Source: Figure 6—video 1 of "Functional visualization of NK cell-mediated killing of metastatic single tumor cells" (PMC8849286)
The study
The authows inject tumor cells into the tail vein of mice and film the living lung by two-photon microscopy through a vacuum-stabilized window, under anesthesia, to study how host cells and blood clotting factors affect tumor cells lodged in lung capillaries.

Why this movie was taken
To look at the capillary surroundings of tumor cells and test a local vessel injury there. Host cells (green) express hyBRET-ERK-NES, a cytoplasmic ERK biosensor, used here to show cell shapes. B16F10 mouse melanoma cells (magenta) carry membrane-targeted tdTomato-CAAX; by the Methods they also carry GCaMP6s. The caption says they were injected 4 h before imaging (Methods say 24 h). A small spot of vessel wall was exposed to an 840 nm, 70 mW laser for up to 1 s; asterisks mark ablated spots. Single panel, clock printed, scale bar 20 µm. The first (0m00s) and last (0m59s) frames show different fields, so the file probably joins several clips and the clock may restart.

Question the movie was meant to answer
What, if anything, changes around the tumor cells and the marked spot over time?

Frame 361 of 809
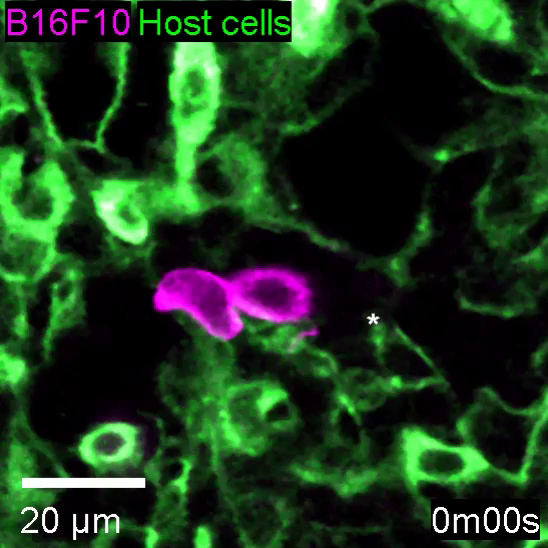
The lung surface filmed here is a mesh of thin alveolar walls threaded with capillaries, where blood passes within a micrometre or so of air. Melanoma cells injected into a tail vein reach this bed first and, being wide and stiff compared with blood cells, tend to lodge there. Intact endothelium normally keeps plasma and platelets away from the clot-promoting matrix and tissue factor beneath it. The laser injures that lining at one spot, testing whether local damage provokes a response, such as platelet adhesion and clotting, that reaches the tumor cells.

At time zero, two B16F10 cells lie pressed together, one bent and one oval, each about 13 µm long, as if moulded to a narrow space, probably a capillary. Their tdTomato-CAAX outlines are continuous, so both look intact; a small curved strip of tumor membrane nearby could be a protrusion or a shed fragment. The biosensor fills the host cytoplasm and leaves nuclei dark, revealing slender septa and plumper cells that may be epithelial cells or leukocytes. Airspace and plasma are both unlabelled, so dark gaps alone cannot identify the lumen. The marked spot, about 10 µm from the oval cell, shows no host-cell accumulation yet. A faint tumor-channel haze already lies beside it, perhaps burn autofluorescence, so the pulse may have come just before; this is a starting point, not a proven uninjured baseline.

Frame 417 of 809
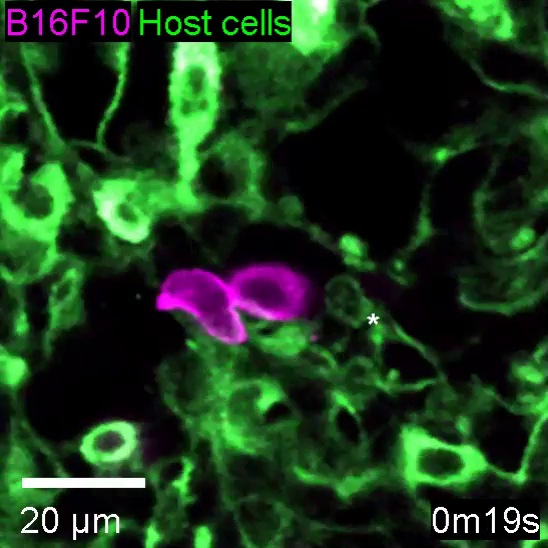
Host material gathers within seconds at the marked spot, far too fast for cells to crawl in from tissue, so it probably arrives in blood. Small bodies appear beside the oval melanoma cell by 2 to 3 s and by 4 s form a mass covering nearly 40 µm² that bridges the gap to the spot. It holds until 10 s, then most of it vanishes within a second, while tissue farther away stays steady. This fits platelets adhering to exposed matrix in a loose plug that flow then strips off; some shedding is normal after laser injury of other small vessels (PMC6899896). Debris or blebs from the burned endothelium could look alike, and no platelet marker is shown. A faint, ring-like body about 6 µm wide, perhaps a trapped leukocyte or a swollen endothelial cell, stays beside the tumor cell from 4 s onward.

A separate bright, two-lobed body settles on the opposite wall between 13 and 19 s and stays, marking a second place of attachment. Clumps also cross the dark space beyond the spot at 11 to 12 and 16 s, and thin streaks pass alongside the tumor cells, so these spaces are probably perfused lumen. Both melanoma cells stay lodged with continuous membranes. The nearby membrane strip stretches into a thread at 11 to 14 s and is only a dot by 19 s, as a tether tugged by flow might be, although a shift out of focus could do the same.

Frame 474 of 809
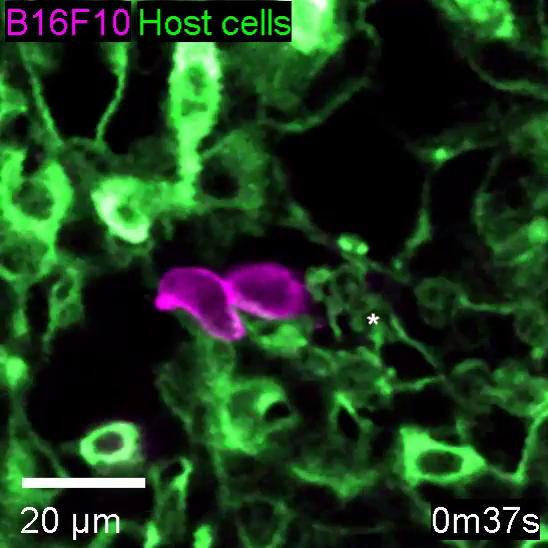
A second wave of host material now reaches the melanoma cell itself. The injured area is not idle before it: from 22 s a smaller arm of host material forms between the spot and the neighbouring septum and holds until about 33 s, suggesting renewed but limited attachment, although septal tissue moving into focus could contribute. From 32 s, bodies of about 3 µm appear between the ring-like cell and the oval tumor cell, and by 37 s they form a chain along that side. Their sudden arrival fits blood-borne platelets or small platelet clumps catching on a growing clot, though endothelial blebs or fragments remain possible. The bright body on the opposite wall stays in place throughout.

Larger rounded bodies, about 7 µm across with dark centres, gather in the space beyond the spot. They are clear by 28 s, and that side is still crowded at 37 s. They are probably leukocytes slowed by adhesion or disturbed flow. A brief streak beside the oval tumor cell at 25 s suggests blood still passes it, so the vessel is probably not fully blocked.

Both melanoma cells remain lodged with continuous membranes; contact with host material has not visibly damaged them.

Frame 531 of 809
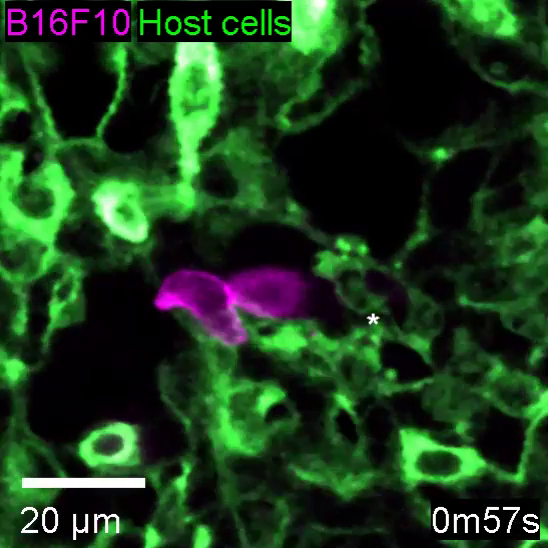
The clot-like material beside the melanoma cell consolidates, holds for about ten seconds and is then displaced onto the wall. The chain seen at 37 s collapses within two seconds into a dense mass about 7 to 8 µm long and 5 µm wide, between the oval tumor cell and the spot, which stays almost still through 51 s. From 52 s the mass becomes lobed, shifts about 3 µm away from the tumor tip toward the neighbouring septum, and by 57 s lies flattened along it, leaving a dark gap beside the tumor cell. The bright material in that area changes little in amount during the move, so this looks more like a plug pushed and spread against the wall than one torn away whole. Platelets packed together without much fibrin would be expected to yield to flow like this, though some loss, or tilting through the focal plane, cannot be excluded.

On the opposite wall, the body that has been attached there since before 20 s gains neighbours from about 51 s and roughly doubles in area by 57 s, next to the ring-like cell, so adhesion continues. Rounded cells beyond the spot keep changing, so traffic there has probably not stopped. Both melanoma cells stay lodged without obvious rupture, although the oval cell's softer outline may reflect a focus shift.

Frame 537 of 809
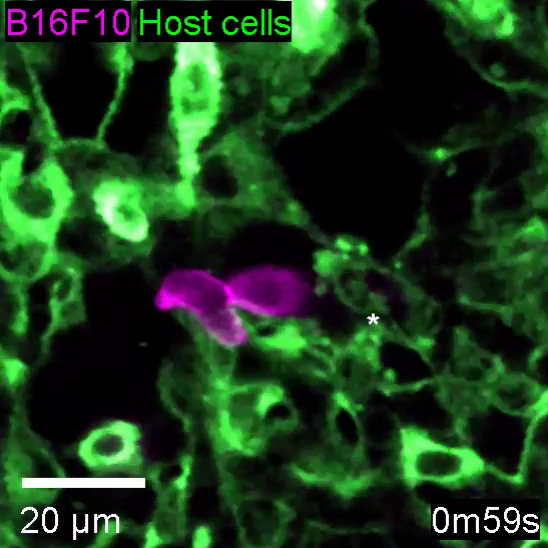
The injury site keeps its new arrangement: the gap between the oval melanoma cell and the marked spot stays dark, the displaced material still lies along the neighbouring septum, and the enlarged cluster persists on the opposite wall beside the ring-like cell. Material that holds at a wall probably has firmer attachment, as platelets bound directly to exposed matrix would, than material spanning open lumen. A small lobe now extends from the wall cluster toward the tip of the tumor cell, but two seconds is too short to call this renewed growth.

Small bodies also come and go in a rimmed space farther from the injury. Fixed septa and cells nearby look as steady as in earlier seconds, so a focus shift explains this poorly; blood cells or platelets passing through a perfused vessel are more likely. Both melanoma cells stay lodged with no visible rupture.

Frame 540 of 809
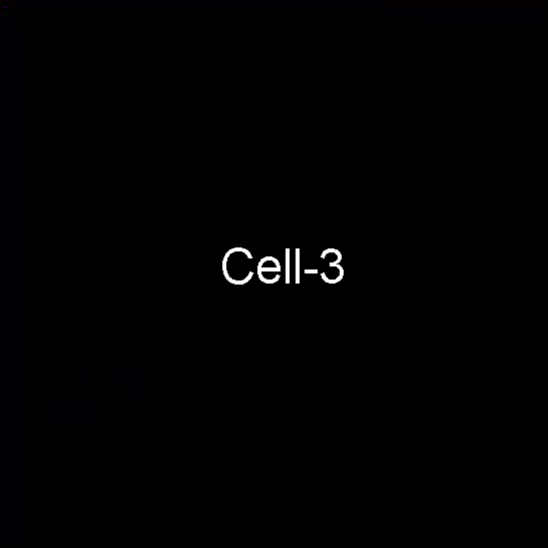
No tissue is visible in this interval: a "Cell-3" title card ends the clip, so the two melanoma cells were last seen at 59 s, still lodged and without obvious rupture. Whether the cluster on the wall beside the ring-like cell went on to grow, or the material spread along the septum stayed there, is unknown. One minute is also short for a clot. After laser injury of other vessels, a platelet-rich thrombus typically grows fast, shrinks and only then stabilises (PMC13004377), so early shedding and rearrangement do not mean that clotting failed.

The card probably introduces another tumor cell in a different stretch of capillary, where the clock may restart. That would test whether rapid gathering of host material at a damaged wall, contact with the tumor cell and later displacement recur, or depended on flow and vessel shape here. Intact tumor membranes do not rule out signalling inside those cells, which this display does not report.

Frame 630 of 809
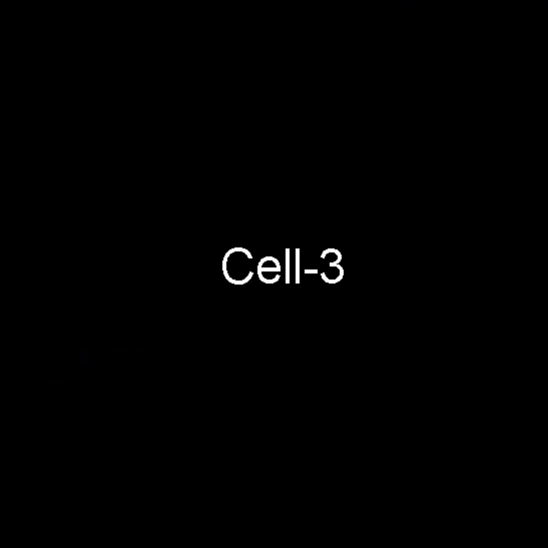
The lung tissue stays out of view for this whole interval, because the "Cell-3" card is still showing. Nothing can be learned here about the melanoma cells, the injured wall or the blood flow, and the length of the card should not be counted as time in which the clot grew or broke up.

The next field can help separate two readings left open so far. Debris or blebs from burned endothelium should be most abundant right after the laser pulse and then run out, whereas platelets carried in by blood can keep arriving and build up in waves. The late second wave beside the oval melanoma cell favours platelets, but only modestly, since one site cannot rule out delayed blebbing or movement through the focal plane. Repeated build-up at another injured capillary would strengthen that reading.

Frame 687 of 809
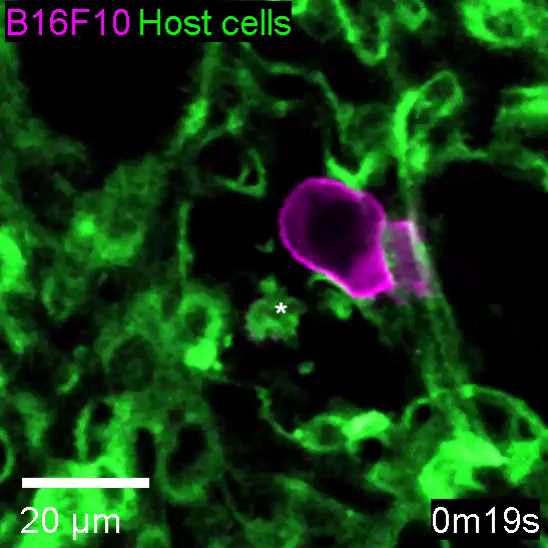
Host material again gathers where the vessel wall was injured, now beside a different melanoma cell, and most of it arrives in one step. Until about 6 s the marked spot holds little more than a small ring-like body, and host signal gains only slightly by 9 to 10 s. Between 10 and 11 s the covered area nearly doubles, to about 54 µm², while distant tissue stays steady; by 17 to 19 s it is a lobed mass about 9 to 10 by 8 µm. Such a jump fits a clump of platelets arriving from blood and catching on the wound, although a swelling, damaged cell or a mass moving into the focal plane could also appear suddenly.

Small bodies of about 2 µm, platelet-sized, flit through the dark space beside the tumor cell from 2 to 3 s onward, marking it as blood-filled lumen. The dark space farther past the spot shows no such passing bodies and may be an airspace, so the injured strip is probably the thin wall between them. Faint host tissue just beyond the spot fades by about 12 s, perhaps from damage or a small focus change.

The melanoma cell, about 20 µm long, bulges into the lumen and tapers toward the septum, where it is probably anchored. Its membrane and shape stay unchanged. The host body at its tip was already there at the start, and the new mass has not clearly reached the cell. Faint tumor-channel signal at the spot, present from 0 s, may be burn autofluorescence.

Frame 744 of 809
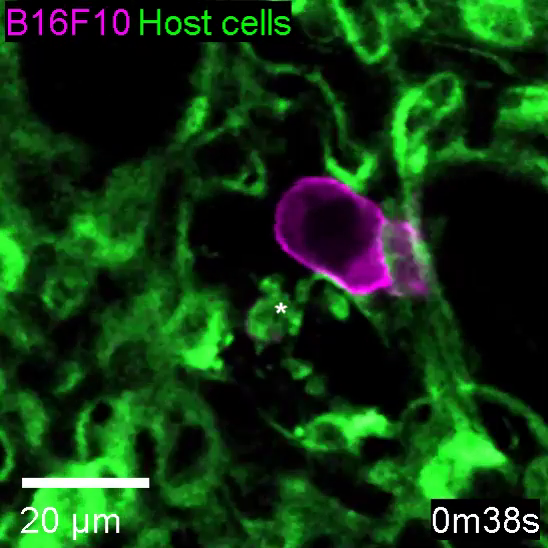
The host mass at the injured wall stops gaining size and persists. Its core stays about 8 to 9 µm wide, while smaller bodies collect around it: by 35 to 38 s some fill part of the gap toward the melanoma cell. Others gather on the far side of the plug between 25 and 30 s and then stay, at the edge of a dark space that carries no passing bodies. If that space is air, material is lodging on the alveolar side of the breach; if not, it is stalled in very slow blood. All this fits platelets held in a plug that outlasts the mass stripped off at the first site. However, the mass looks ring-like, its centre dimming from 21 s, and some attached bodies about 3 µm wide look hollow, so a swollen, blebbing injured cell remains a serious alternative.

The melanoma cell stays lodged with a continuous membrane, and the bridging material has not clearly attached to it. In a neighbouring capillary-like profile, a bright cell, probably a leukocyte, shifts along the wall through 28 s and is gone by 31 s. This suggests that nearby vessels still carry traffic, so any blockage is probably local.

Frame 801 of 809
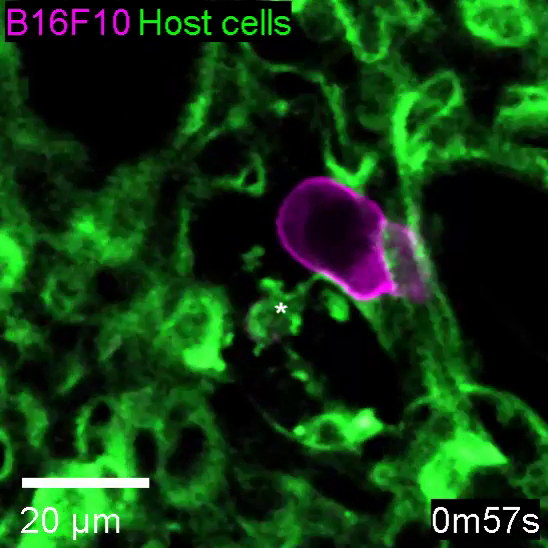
The plug at the injured wall holds its size while host material lodges at a new place in the lumen between it and the melanoma cell. A speck about 2 µm wide appears there at 47 s, and at 53 s it abruptly becomes a lobed cluster 4 to 5 µm across that stays almost still to 57 s. Material that stays put in a blood-filled space must be tethered, perhaps to the plug or the wall out of plane, or sit in stalled flow. Its late, sudden gain, long after the early build-up, fits platelets or a small clump catching on a growing aggregate, though an out-of-plane bleb rising into view could look similar.

The bodies on the far side of the plug form a short row that persists, so material is retained on both sides of the injured wall. The plug's centre dims further, leaving a knobbly rim, so an injured, blebbing cell with platelets around it is also plausible. A thin strand now seems to link the plug to the lining under the tumor cell, but attachment to the tumor is unproven. The melanoma cell stays lodged and intact. A rounded cell, probably a leukocyte, appears in a neighbouring profile at 50 s and is gone a second later, and another enters at 56 s, so traffic continues nearby.

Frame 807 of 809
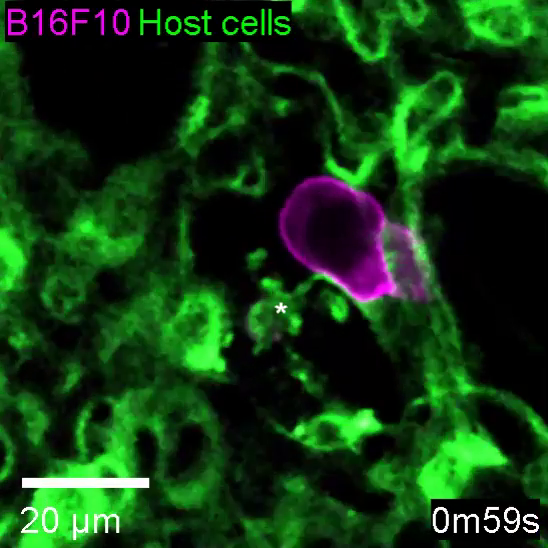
The plug and the melanoma cell hold steady through these last two seconds. The knobbly mass at the injured wall, the thin strand and the row of bodies beyond the plug stay in place. The small cluster near the tumor cell becomes slightly more compact while surrounding tissue stays steady, which fits a loose aggregate rotating or tightening. A dim rounded body in a neighbouring profile is still there at 58 s and fades by 59 s, probably a passing blood cell.

Across the two sites reviewed here, host material gathered within seconds of the start. At the first, one mass was stripped off and a later one was pushed onto the septum, while a wall cluster held; at the second, the main mass stayed. Local flow or anchoring strength probably sets that difference. Platelet recruitment fits best, but without platelet or fibrin markers, blebbing injured cells cannot be excluded. The tumor cells at both sites stayed lodged without visible rupture; whether the clot material firmly coats or shields them remains untested at these two sites.

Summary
Capillary endothelium normally separates blood from clot-promoting matrix, and breaching it recruits platelets. After laser injury of other vessels, platelet-rich thrombi typically grow fast, shrink and then stabilise (PMC13004377). The file shows three injured sites, each on its own one-minute clock, and all fit rapid platelet recruitment, although platelets are not specifically marked.

At Cell-1 (frames 91 to 269), a gap in the wall is already present at 0 s. Host material covers the spot within about 10 s and keeps growing, from roughly 100 µm² to more than 300 µm², and from 53 to 57 s a loose arm extends about 15 µm to within about 7 µm of the melanoma cell. Separately, a body about 2.5 µm wide docks on that cell's vessel-facing surface at 17 to 18 s. The docked material partly spreads into a thin cap that stays until about 56 s, and a bead lodges at the junction of tumor cell and wall from 37 s to the end.

At the second site, two melanoma cells lay lodged together. A mass formed by 4 s and was mostly stripped off between 10 and 11 s. Smaller material re-formed at 22 to 33 s, and a further wave reached the oval cell's side from 32 s, packed together by 39 s, then shifted onto the neighbouring septum from 52 to 57 s. A cluster on the opposite wall held from 19 s and enlarged.

At the Cell-3 site, the mass nearly doubled between 10 and 11 s, reached about 9 to 10 by 8 µm and persisted with a dimming centre. Bodies lodged on its far side from 25 to 30 s, and a small cluster lodged in the lumen at 53 s. All four melanoma cells stayed lodged without visible rupture. Local flow and attachment strength probably decided whether material was kept or shed.

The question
Yes, host material changes around every injured spot: compare frames 91 and 267, frame 361 with frames 373, 393 and 417 to 537, and frames 641, 663 and 807. It gathers too fast for crawling cells and arrives in late waves and sudden steps, favouring platelets from blood over burn debris. Perfused lumen can be told from airspace because small bodies repeatedly cross it. The melanoma cells show no comparable change in shape. Host material stayed on the Cell-1 melanoma surface for tens of seconds (frames 145 to 259); firm attachment at the other sites is unproven.

The movie does not show platelet identity, fibrin, tumor calcium or ERK activity. It has no uninjured control, and no image is clearly taken before the pulse. Out-of-plane motion remains a concern, although tissue away from the spots stayed steady during the largest changes.

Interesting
First, small bodies dock on the Cell-1 melanoma cell and partly spread, about 25 µm from the injury and well before the main clot approaches. They may be activated platelets adhering to the tumor cell; confidence is moderate for lasting contact and low for identity. Labelled platelets, with and without injury and with integrin blockade, would test it.

Second, the sites differ: Cell-1 grew to the end, the second site shed one mass and displaced another, and Cell-3 kept its own. Weak platelet contacts or stronger flow could explain this; confidence is moderate for the difference and low for the cause. Labelled platelets, fibrin and plasma, with and without thrombin inhibition, would test it.

Third, the Cell-3 mass became a knobbly rim around a dimmer centre, with hollow-looking attached bodies. A blebbing injured cell might form the core and platelets the rim. Confidence is low to moderate; platelet depletion, with an endothelial label and a membrane-permeability dye, would separate them.

Fourth, dim tumor-membrane signal overlaps host signal where the Cell-3 melanoma cell meets the septum, from frame 631 to the end, so it did not arise during the filmed minute. The tumor cell may extend a process through the wall, or host cells may have taken up its membrane. Confidence is low, because overlap in depth could look the same; z-stacks with labelled endothelium would test this.

